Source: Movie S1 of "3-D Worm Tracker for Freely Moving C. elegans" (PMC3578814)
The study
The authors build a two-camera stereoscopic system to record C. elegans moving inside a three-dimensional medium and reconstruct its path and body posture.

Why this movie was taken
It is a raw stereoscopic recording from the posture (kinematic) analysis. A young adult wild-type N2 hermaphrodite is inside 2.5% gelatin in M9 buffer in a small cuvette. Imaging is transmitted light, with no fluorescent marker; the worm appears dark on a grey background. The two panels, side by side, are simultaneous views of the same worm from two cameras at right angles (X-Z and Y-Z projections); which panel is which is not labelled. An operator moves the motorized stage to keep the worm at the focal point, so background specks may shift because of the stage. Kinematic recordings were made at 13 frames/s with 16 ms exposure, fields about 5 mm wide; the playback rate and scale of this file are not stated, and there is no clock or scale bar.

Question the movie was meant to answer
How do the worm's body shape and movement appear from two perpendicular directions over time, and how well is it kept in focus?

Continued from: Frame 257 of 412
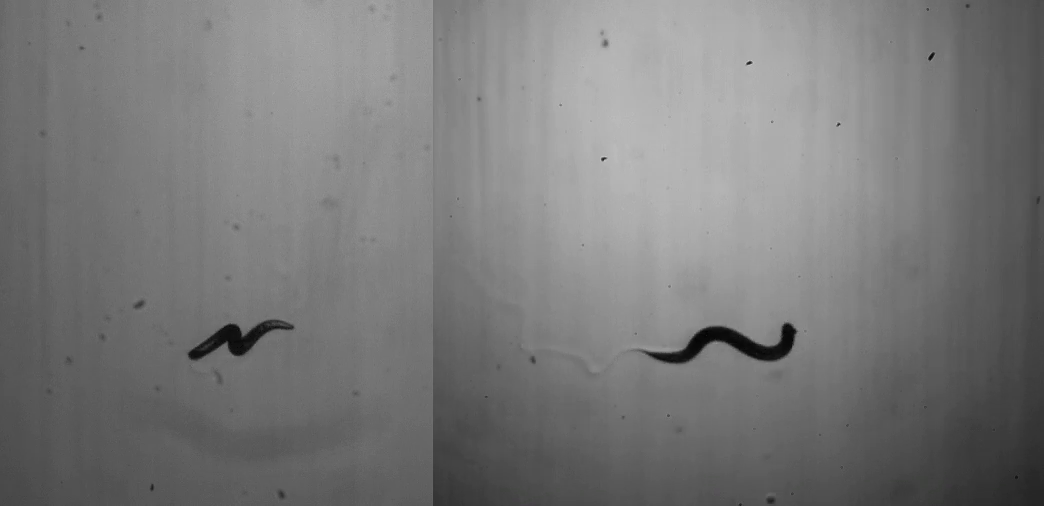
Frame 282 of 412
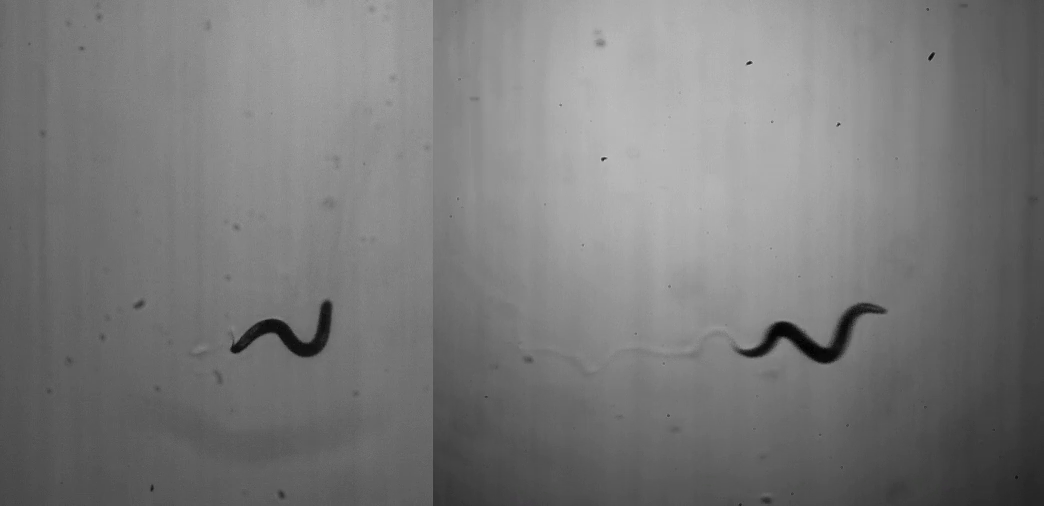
The worm keeps crawling forward, and its neck muscles now make a fairly regular, alternating wave through about one full swing. In the right view the head comes out of its end-on pose, arches over, dips, folds sharply upward, climbs and levels off. The left view shows the same dip and climb. By the end, the trunk's crest and trough line up across the two views along one diagonal course, so the trunk is probably bending in a nearly vertical plane oblique to both cameras. This fits the dorsoventral wiring of body muscle without needing much twist. The head leaves that plane: its tip extends sideways in the right view but is blunt in the left, beginning another turn.

Grip is very good. Allowing for a small late stage shift, the crest just behind the head has stayed fixed while becoming a mid-body bend. The former mid-body trough reaches the tail within about half a body width of its old site. The tail has threaded out of the left view's older fold, and the right view's groove preserves the last crest.

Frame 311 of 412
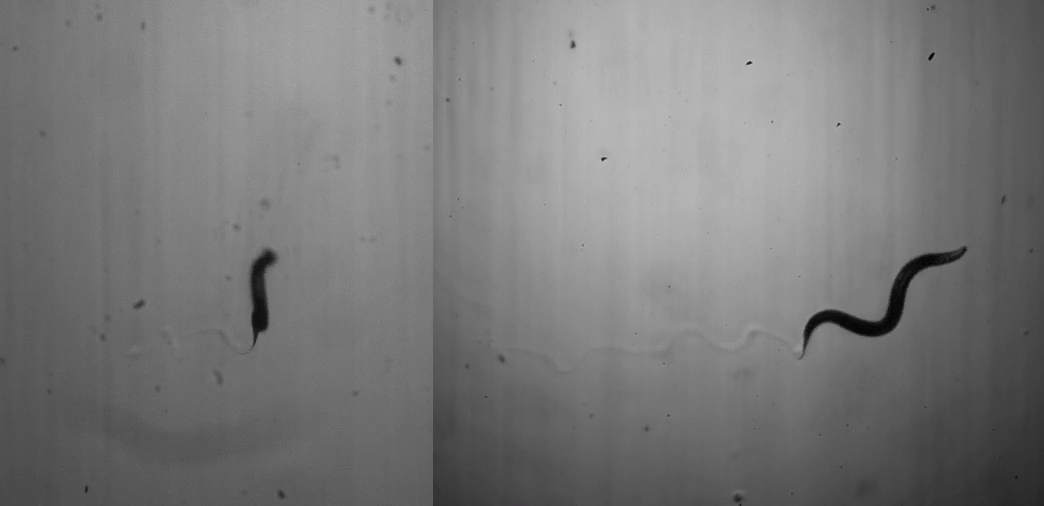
The worm keeps crawling forward through nearly one full wave and carries out the turn its head had begun, swinging from its oblique course to one mostly along the left camera's line of sight. In the right view its neck muscles arch the head over, dip it, fold it sharply upward, then level it again into a climb. The left view's S-shaped trunk meanwhile collapses into a short, nearly vertical column, so the new alternating bends lie almost edge-on there. The wave has therefore settled into a new, nearly flat plane, as dorsoventral body-muscle wiring would allow after the head reoriented it. The longer wave in the right view is probably partly reduced foreshortening.

Grip stays very good. Allowing for early stage shifts, the right view's new crest and trough hold within about half a body width as the body passes, and the tail reaches the old trough and leaves a V-shaped groove. A small sideways bend of the head in the left view may start the next turn.

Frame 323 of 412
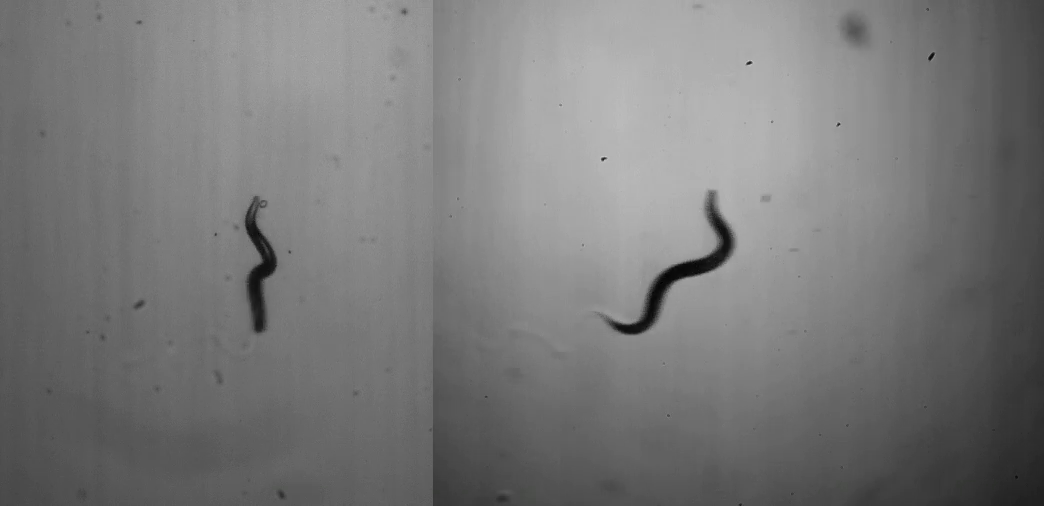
The worm keeps crawling forward and turns from a shallow climb to a steep one, because its head adds a strong bend that is oblique to both cameras. In the right view the head curls sharply upward, then extends up and slightly backward over the trunk. The left view shows the small sideways bend seen earlier continuing into this turn: the head swings to the opposite side, reaches upward and tips back, leaving a zigzag front. Stronger contraction of the neck muscles on one oblique side is probably the cause, although body roll could help turn the plane.

Grip remains very good. Relative to gel specks, the new corner stays almost fixed in both views as the body feeds through it, and the right-view trough becomes the tail bend at its old site. Only the shoulder ahead of it sags about half a body width.

The last blunt head tip in the right view is unreliable, since stage motion smears that frame.

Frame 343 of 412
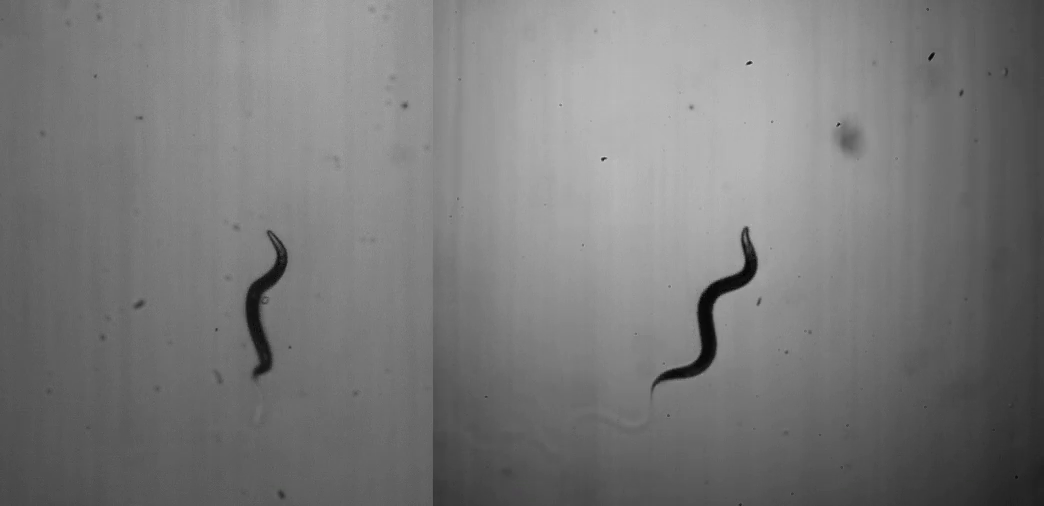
The worm keeps crawling forward and has settled into its steep climb, with the neck muscles making about one full alternating swing. In the right view the head tips forward, levels out, then turns sharply up again. The left view shows it blunt at first, then hooking and extending to the same side before curling back. Because the left view lags slightly, the head probably circles a little as head-muscle quadrants peak in turn. Yet the trunk's bends end at matching heights in both views, so the body is probably bending close to one plane oblique to both cameras. Dorsoventral body-muscle wiring could sustain such a wave without much roll.

Allowing for a large late stage shift, the strong turning corner stays within about half a body width as it passes to mid-body in the right view, and lies near the tail in the left. The right view's former shoulder becomes the tail bend, and the groove keeps the older trough, so slip remains slight. Sharper focus shows a tapered head, confirming that the blunt tip was smear, with a clear front consistent with the pharynx.

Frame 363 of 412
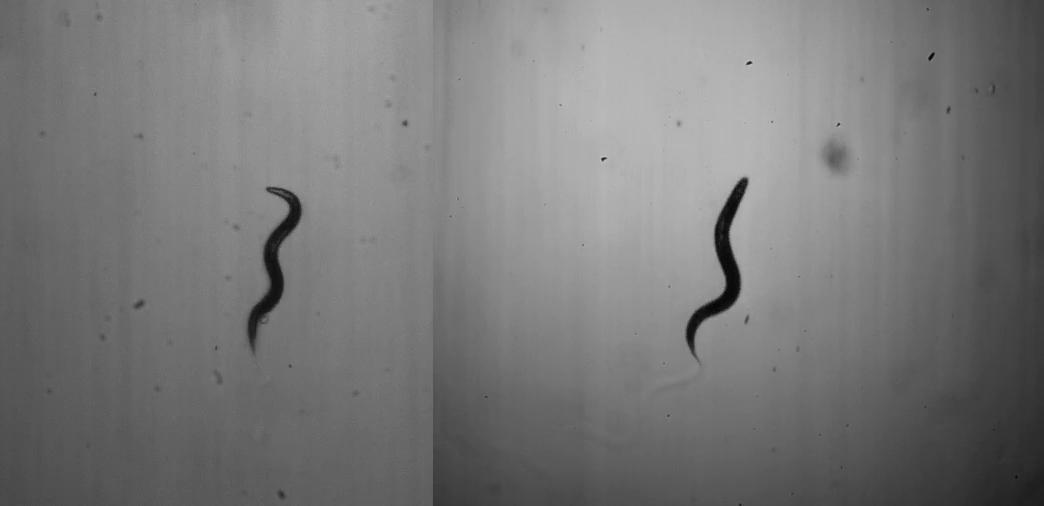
The worm keeps climbing, but its head begins to leave the trunk's oblique plane. In the right view the neck muscles bend the head to one side, swing it to the other, then open that hook into a nearly straight upward reach. The left view shows the matching swing slightly earlier, then the head folds sharply back the other way. This last bend is strong there and almost absent in the right view, so it lies mostly along the right camera's line of sight. The left view previously lagged and now leads, which argues against a steady one-way corkscrew roll. Changing drive to the head-muscle quadrants more likely produces these turns.

Grip remains very good. After allowing for the stage, the bend behind the head stays within about half a body width in both views as it passes to mid-body. The former mid-body bend now holds the tail, and the right view's groove preserves the stretch just vacated. The newest bend in the right view is shallower, partly because the wave is turning out of that plane.

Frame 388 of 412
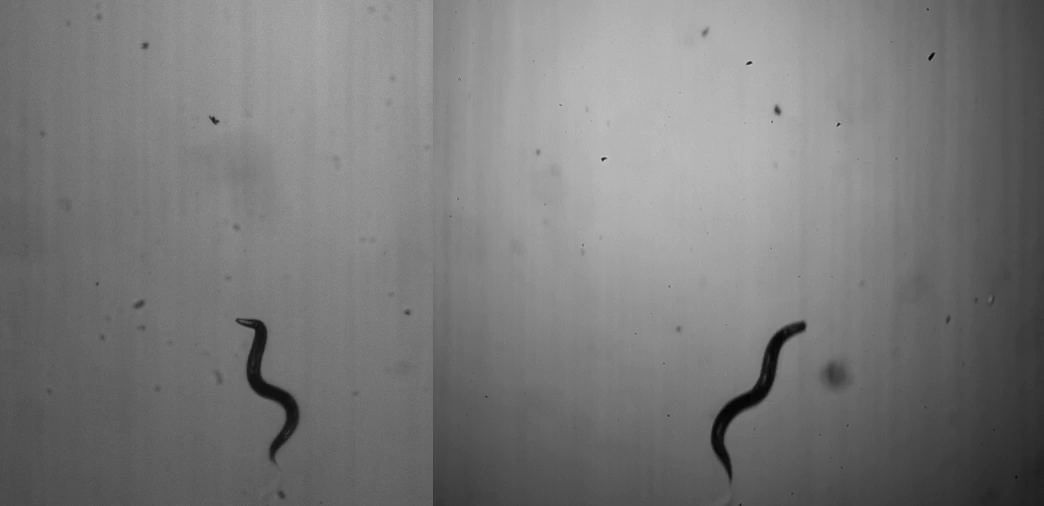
The worm keeps crawling forward and climbing, now along a diagonal, because the out-of-plane bend begun by the head has turned the whole wave. The head first hooks over in both views, so the bend that was almost hidden in the right view becomes clearly oblique. The neck muscles then lift the head and bend it over again, completing about one swing.

The older mid-body bend pointed the same way in both panels, whereas the newer bends point opposite ways at matching heights. About the climbing axis, the bending plane has turned by close to a right angle and then settled again, with the body nearly flat in its new plane. Uneven drive to the head-muscle quadrants or a body roll could start this; dorsoventral body-muscle wiring then probably sustains a nearly planar wave only if the trunk also rolls to match.

Grip is good but not perfect. Allowing for the large stage shift, the former bend behind the head now lies near the tail, and the tail tip has reached the old mid-body bend. In the right view the body keeps within about a third of a body width of its path, but in the left the upper side of the old hook has sagged by close to a full width, so this sharp corner opened as the body passed.

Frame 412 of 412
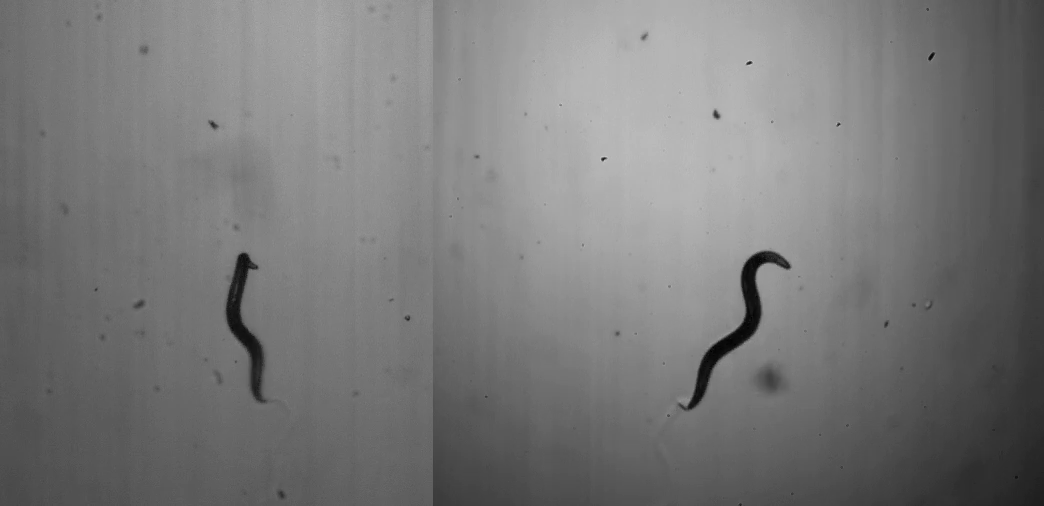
The worm keeps crawling forward and upward, and its head takes about one more full swing and starts another turn of the bending plane. The neck muscles first lift the head, with the new bends pointing opposite ways in the two views, as before. The head then arches over into a deep hook in the right view but appears only as a small knob at the folded front in the left. This last bend therefore lies mostly along the left camera's line of sight, again probably from changed drive to the head-muscle quadrants or a body roll.

The trunk still follows the head's path, with modest slip. Allowing for the late stage shift, the former head bend in the left view now lies behind mid-body and the right view's former mid-body bend holds the hooked tail, but both have straightened inward by up to about two-thirds of a body width. The groove preserves the tail bend just vacated. To the end, the head keeps choosing new directions and the bends keep running from head to tail, with no sign of a reversal.

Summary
The worm is a pressurised tube bent by four strips of body-wall muscle. From other work, motor neurons contract one side while relaxing the opposite side, and proprioceptive coupling passes each bend tailward. Here the worm crawls head first throughout: bends run from head to tail in both views, with no sign of a reversal. The head swings about once every 24 frames, and the body covers about six body lengths along its path, roughly five of them net. About one frame in 13 repeats the one before, so the movie would last about 29 s if the distinct frames were recorded at 13 frames/s; the file's timing is not confirmed.

The worm climbs, then makes a large arching turn (56–74) into a course across the right view (103). It turns from climbing to descending (142–163), levels (178–196) and climbs again (215–237). It crawls in nearly flat, alternating waves at 282 and 311, then climbs steeply (323–343). The bending plane turns by close to a right angle between 363 and 388, and another turn begins at 412.

The head sets each new direction. The gel holds most bends nearly in place while the trunk threads through them, turning muscle contraction into forward thrust and leaving a groove behind the tail. The trunk usually keeps within a fraction of a body width of its old path, although a few sharp bends flatten by up to about one width.

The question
The movie answers clearly for appearance and fairly well for focus. The same posture can look entirely different from the two directions. At frame 103 the right view shows an open wave and the left a short fold; at 196 an S-shaped trunk looks almost straight in the left; at 311 it collapses to a column there. Projection can also mislead: the tight zigzag at frame 1 comes largely from a trunk running away from the right camera, because the head-to-tail distance combined from both views is no shorter then than later. Bends strong in one view and hidden in the other (163, 363, 412) show that movement is three-dimensional, although the trunk often bends nearly in one plane.

The worm stays inside both fields in every frame. Its edges keep nearly constant sharpness in the right view apart from brief stage smear (323). In the left they are crisp until about frame 80, then drift in and out of focus, softest around 241–252, 301–312 and 349–360. No scale bar or clock allows absolute speeds.

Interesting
1. The head repeatedly bends out of the trunk's plane, and the wave then settles into a new one (282–311, 363–388). I am confident of the turns but not their cause: uneven drive to the head-muscle quadrants, body roll, or both. Sublateral motor neurons that reach the four body quadrants separately, and are needed for larvae to flip over in sleep [PMC5384828], could also roll the trunk. Midline torsion, a fluorescent ventral marker to reveal roll, and calcium imaging of head muscles could separate these.

2. Grip differs between bends: most stay fixed, while others flatten inward by half to one body width (103, 178, 388). This could reflect local muscle drive or gel yielding. I am fairly sure of the slip, measured against gel specks, but not its cause. Tracking beads in gelatin of several concentrations, with muscle calcium imaging, would test it.

3. The head keeps a fairly regular rhythm, mostly 20–30 frames per swing in the right view, while its bending plane changes. Rhythm and steering may therefore be driven separately, or one circuit may do both by shifting balance between quadrants. I am only moderately sure, because projection distorts the timing of single swings. Three-dimensional head curvature in worms lacking the sublateral or nerve-ring motor neurons would help.

